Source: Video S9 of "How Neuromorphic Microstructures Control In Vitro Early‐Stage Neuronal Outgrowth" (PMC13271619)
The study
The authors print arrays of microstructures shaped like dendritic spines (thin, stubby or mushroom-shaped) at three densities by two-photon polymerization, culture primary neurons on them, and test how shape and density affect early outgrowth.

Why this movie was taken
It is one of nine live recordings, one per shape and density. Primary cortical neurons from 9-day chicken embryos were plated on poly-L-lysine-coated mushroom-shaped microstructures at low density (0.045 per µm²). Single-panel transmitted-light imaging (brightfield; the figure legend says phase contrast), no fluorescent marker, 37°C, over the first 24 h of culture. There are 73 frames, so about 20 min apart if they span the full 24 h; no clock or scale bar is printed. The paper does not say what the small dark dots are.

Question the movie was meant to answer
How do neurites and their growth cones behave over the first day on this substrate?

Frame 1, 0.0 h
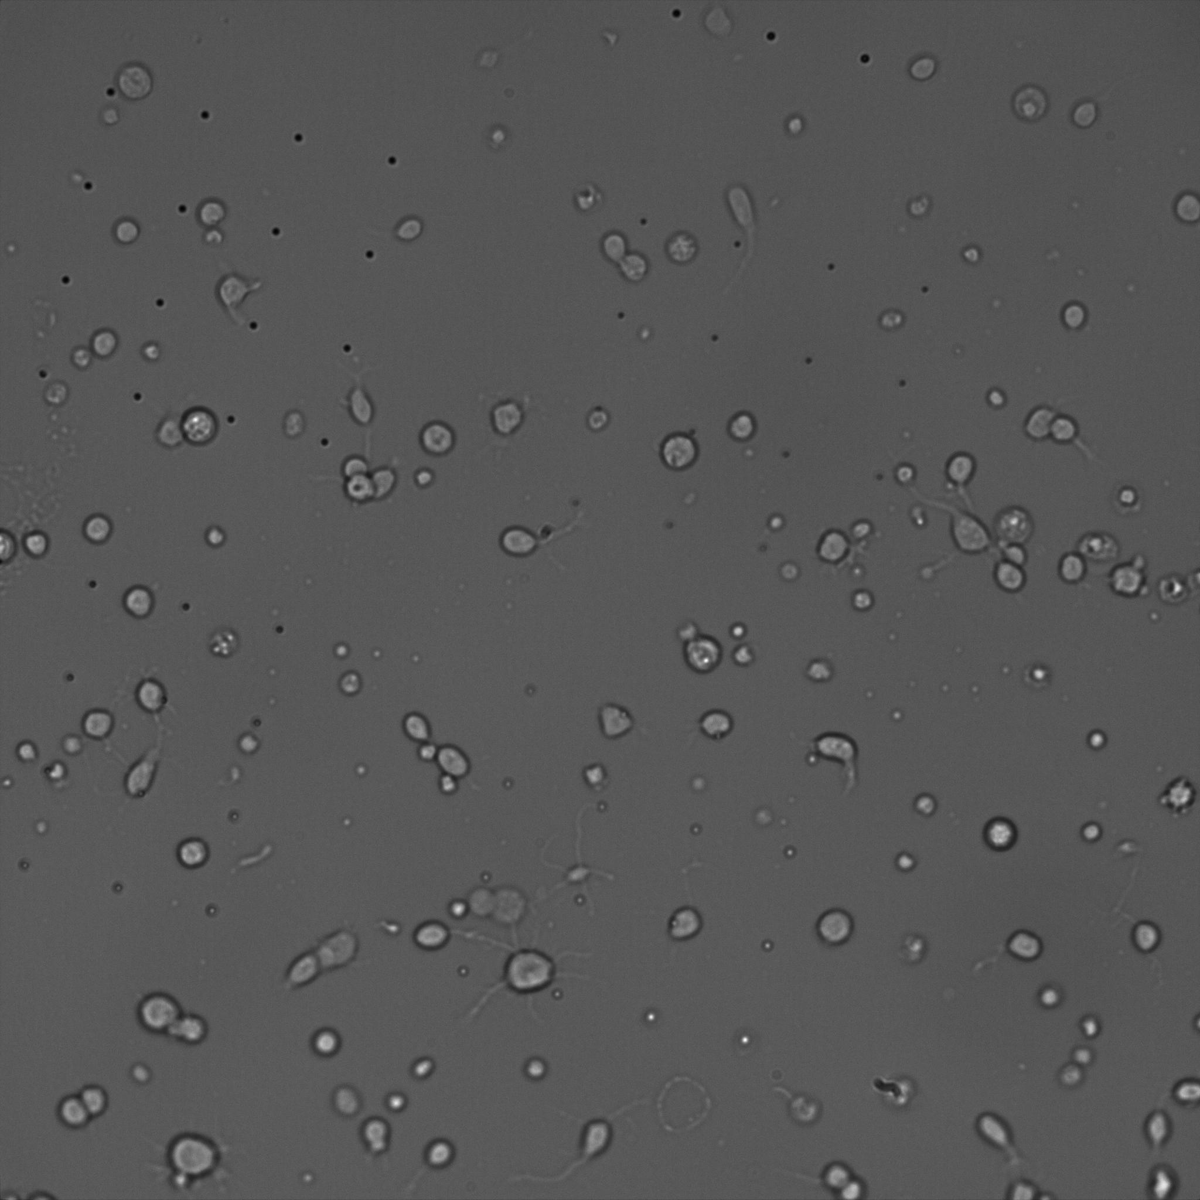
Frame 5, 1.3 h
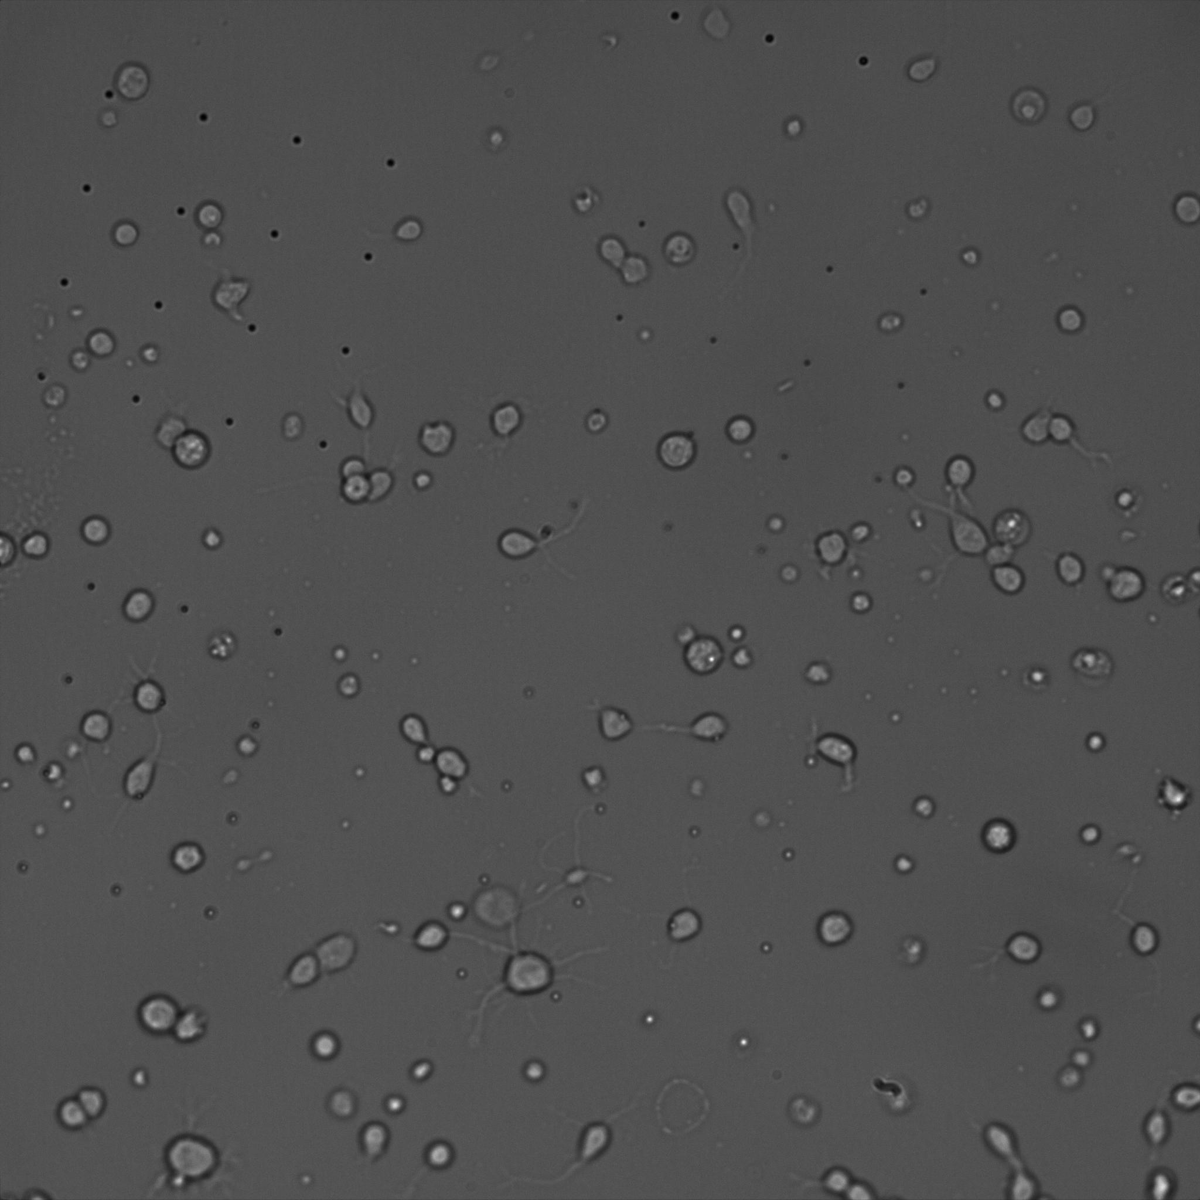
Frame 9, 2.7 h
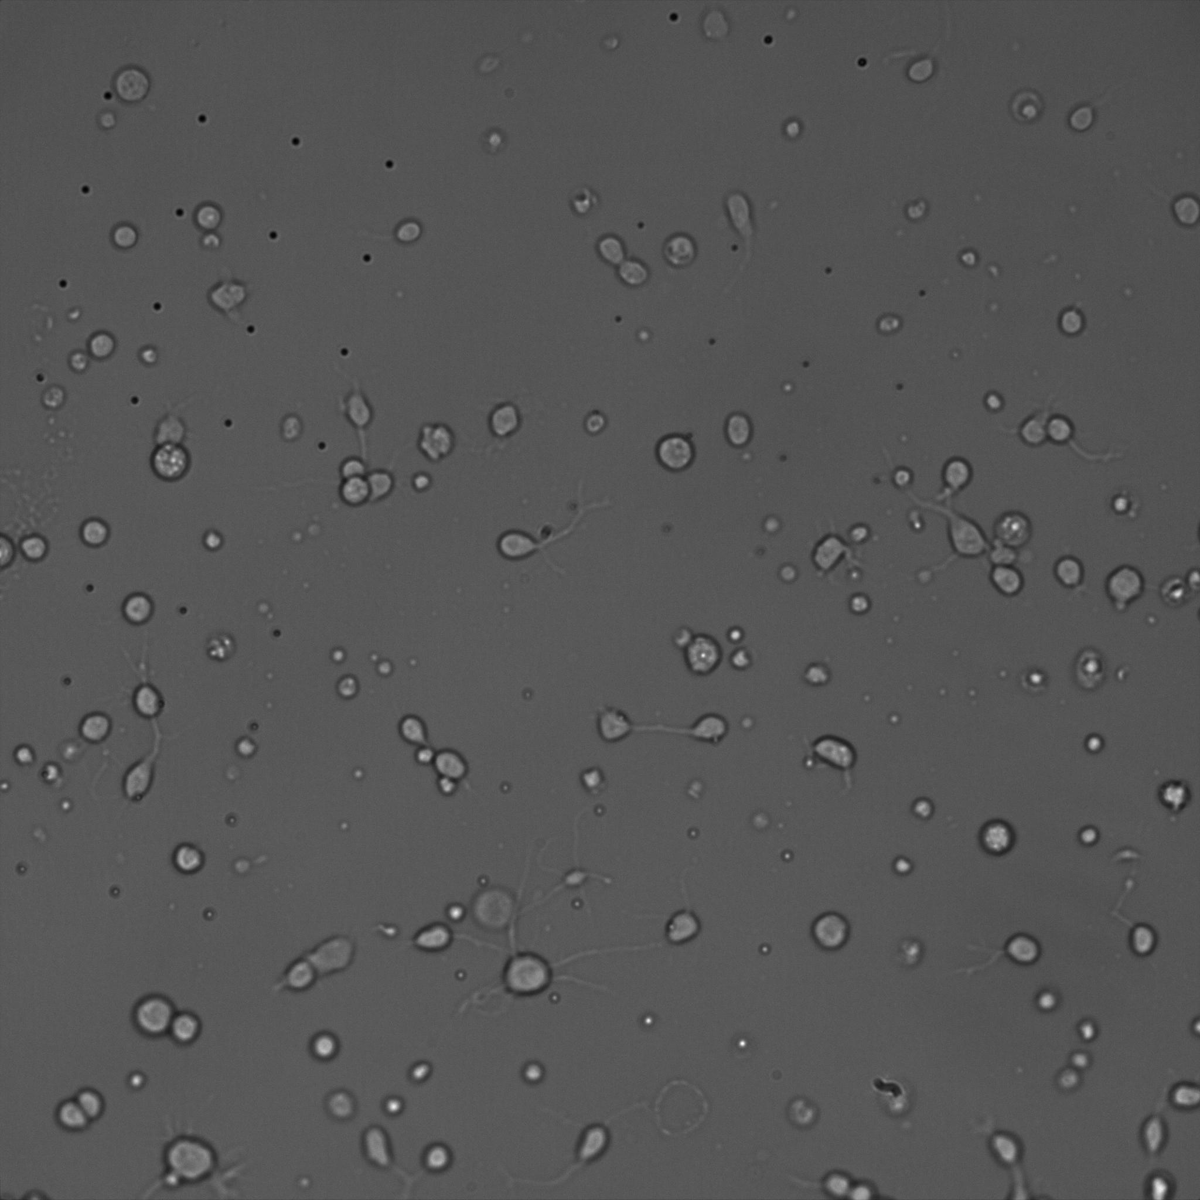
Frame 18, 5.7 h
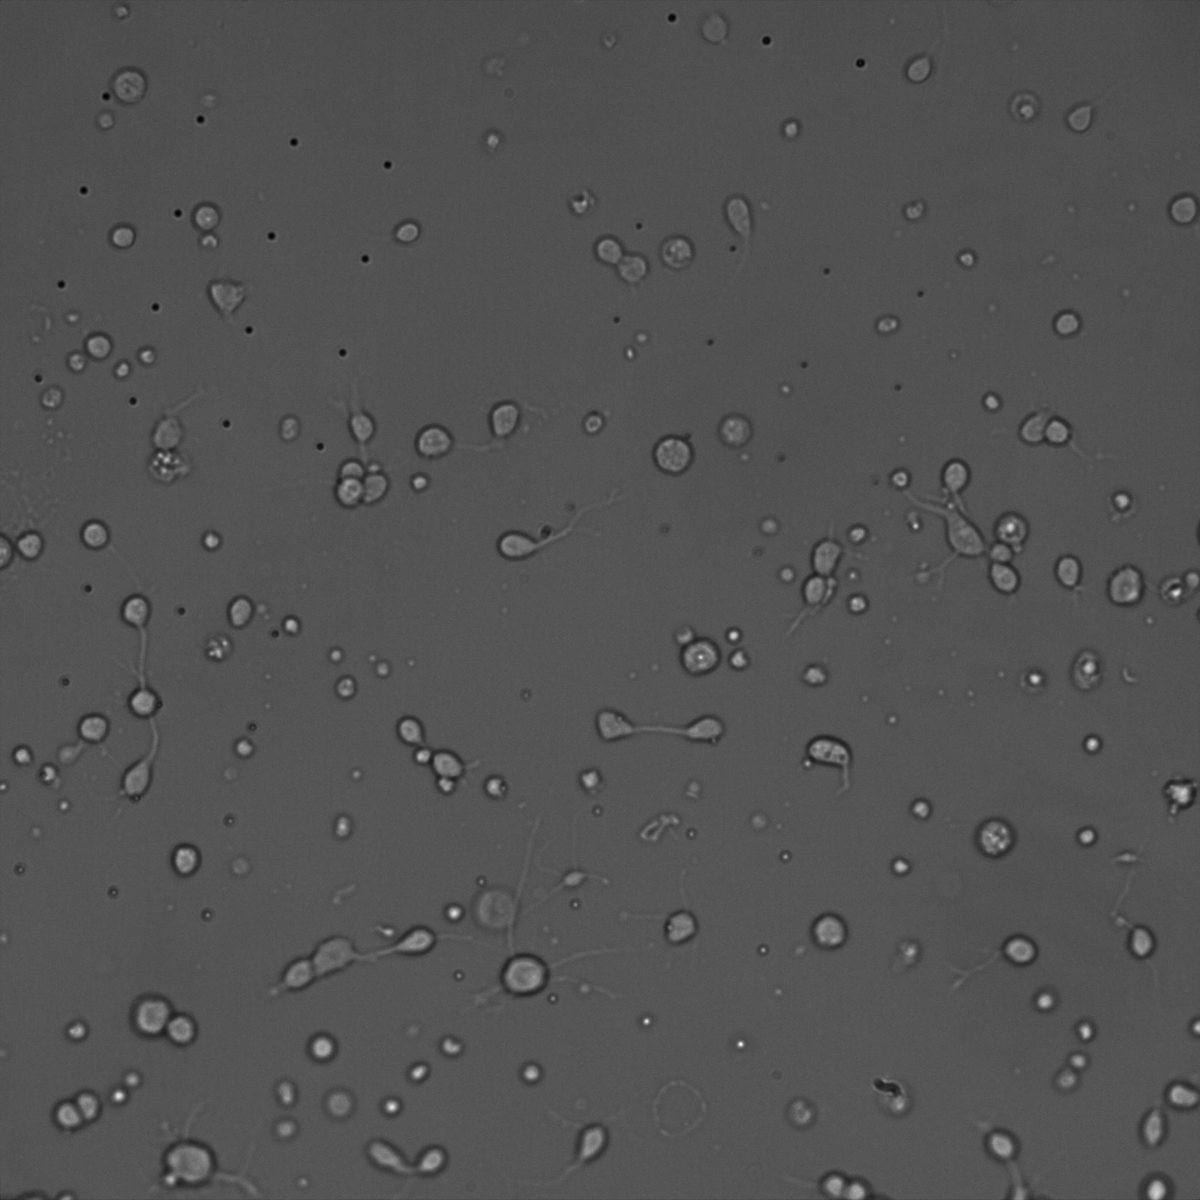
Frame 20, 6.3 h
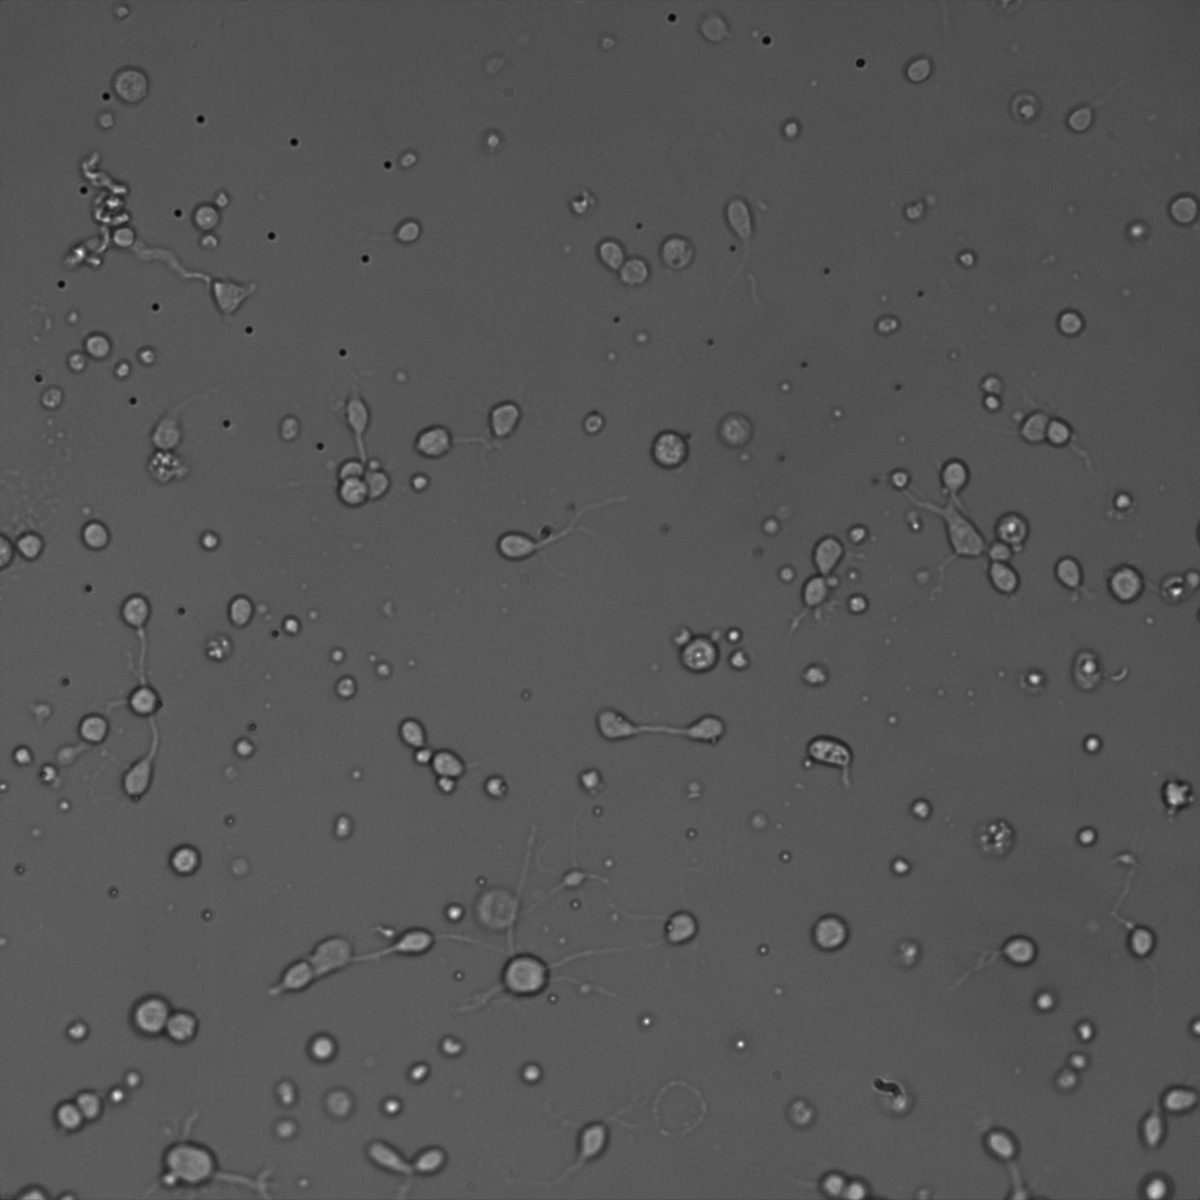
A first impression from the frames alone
A neuron keeps its outgrowth on one side through repeated growth and retraction. From 0 to 24 h visible main arms leave this soma from its left to lower-left side. They lengthen, fork, draw back around 15.7-16.7 h, and regrow to two or three arms by 18-21 h, with none evident on the opposite side. The soma barely moves. Losing and rebuilding arms in the same sector suggests a lasting polarity cue that outlives individual processes, such as a fixed centrosome or Golgi, a retained microtubule stump, a sticky substrate patch, or an external gradient. The teardrop-shaped neuron did sprout from its opposite pole, so this is not a rule in the culture.

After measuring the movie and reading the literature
One persistent nerve-cell process swaps its branches
A young chick neuron seemed to lose its arms and regrow them on the same side, but one arm is visible in all 73 frames while a sibling branch beside it comes and goes, so nothing needs to be remembered.

What cannot be tested comes first. The claim of a polarity cue that outlives its processes needs a time when the neuron has no process, followed by regrowth on the same side. This neuron offers 0 of 73 such frames, and no marker for centrosome, Golgi or microtubules. The interpretation is therefore not supported here.

What is seen: the outgrowth is one-sided. In registered frames the lower-left arm is above background in 73 of 73, even at a strict threshold; the upper-left arm in 72 of 73 at the loose threshold and 60 of 73 at the strict one. The scorable opposite sectors show nothing but a drifting particle at frame 39. Against this, faint one-frame marks appear at the far rim at frames 25, 27 and 46 and may be filopodia, blebs or debris, and a neighbour hides 280-320 degrees. The soma ends 4.7 px from its start.

The described loss at 15.7-16.7 h does not hold: the lower shaft remains, only its distal part shortens. The labile arm is the upper one, weak early and stronger than the lower after about frame 50. Both point back to one exit angle (SD 3 degrees), and a common stem is visible by frames 68-73. Earlier the halo hides the root, so two adjacent exits remain possible. I conclude that a persistent neurite swaps its branches.

Among 15 other hand-picked neurons in S9, S7 and S8, five keep a one-sided root, six have two or more sides, one adds an opposite process and one changes direction. Two fade and return in the same direction. In S9 (1085,115) contrast changes at the same time, so focus may explain it; in S7 (443,568) the soma looks steady and retraction is possible. These two speak against dismissing site reuse in general, but do not establish it. S6 was opened, not scored.

No visible pillar lies near the target, and neurons facing different ways argue against a field-wide gradient. An unseen adhesive patch is untested. Branch competition gave correlations of -0.004 in level and -0.30 in change, so it is not claimed.

The source paper pools angles and retraction and mentions exploratory branching; supplementary images could not be opened. PMC3911915 already describes branches of one cultured neuron growing and retracting. What remains is an ordinary example.

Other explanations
1) Polarity cue outliving its processes. The test needed is an interval with no process followed by same-side regrowth. The target has 0 of 73 such frames, so it cannot be tested there. In 2 of 15 other cells a process fades and returns in the same direction: S9 (1085,115), faint frames 37-47, and S7 (443,568), faint about frames 13-16. In S9 (1085,115) the soma and process contrast also change through this period, as a focus shift would give. In S7 (443,568) the soma looks unchanged at the fade, so a real retraction is possible; process contrast reverses only later. Against: S7 (1150,770) shows lower-right processes in frames 30-32 and a lasting downward one from frame 37, with a soma shift. As a claim for the target: about 4%.
2) Microstructure or sticky patch. Extrapolated lattice sites within about 75 px show no contrast (-1 to -3). The hits at 135-139 px probably overlap cells. Pillar guidance about 5%; an invisible adhesive patch is untested.
3) Field-wide gradient. Other neurons point in differing directions and 6 of 15 have two or more sides. About 3%.
4) Sibling-branch competition. Correlation of levels -0.004, of frame changes -0.30, one cell: not shown, compatible with the best explanation.
5) Imaging artefact. Against for the target: lower arm bright in 73/73, controls flat. Focus does confound other cells.

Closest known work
Nearest: PMC3911915 (opened by passages). It states that branch outgrowth is often accompanied by retraction of sibling branches and re-analyses a cultured cerebellar neuron whose neurites appear, grow and retract. Same: branches growing and retracting on one neuron. Differs: cerebellar cell, tubulin model, competition claimed; mine shows none reliably. Nothing of substance is left as new beyond a chick example on a printed substrate.
PMC13538037 (opened by passages): oscillating extension and retraction in unpolarized cortical neurons, linked to somatic actin waves. Differs: actin imaged, many neurites.
PMC3173449 (opened by passages): second neurite forms opposite the first in hippocampal neurons. Contrast: the target forms none in 24 h; S9 (520,540) does.
Abstract openings only: PMC3240471, PMC9635824, PMC4805541.

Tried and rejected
- Radial length tracing: broken by curvature and halo; false zeros in frames 8, 13, 23, 29 at a visible arm. Replaced by fixed-radius band strength.
- Far-side signals at frames 39 and 68: particles or debris.
- Branch competition: level correlation -0.004, change correlation -0.30; not claimed.
- Pillar guidance: no visible pillar near the cell.
- Same-site regrowth elsewhere: 2 ambiguous of 15, 1 contrary.
- Not run: a random-angle model. Arms sharing a root are not independent draws, and 2 ambiguous returns are too few. The 15 cells were hand-picked by eye and give no population rate.

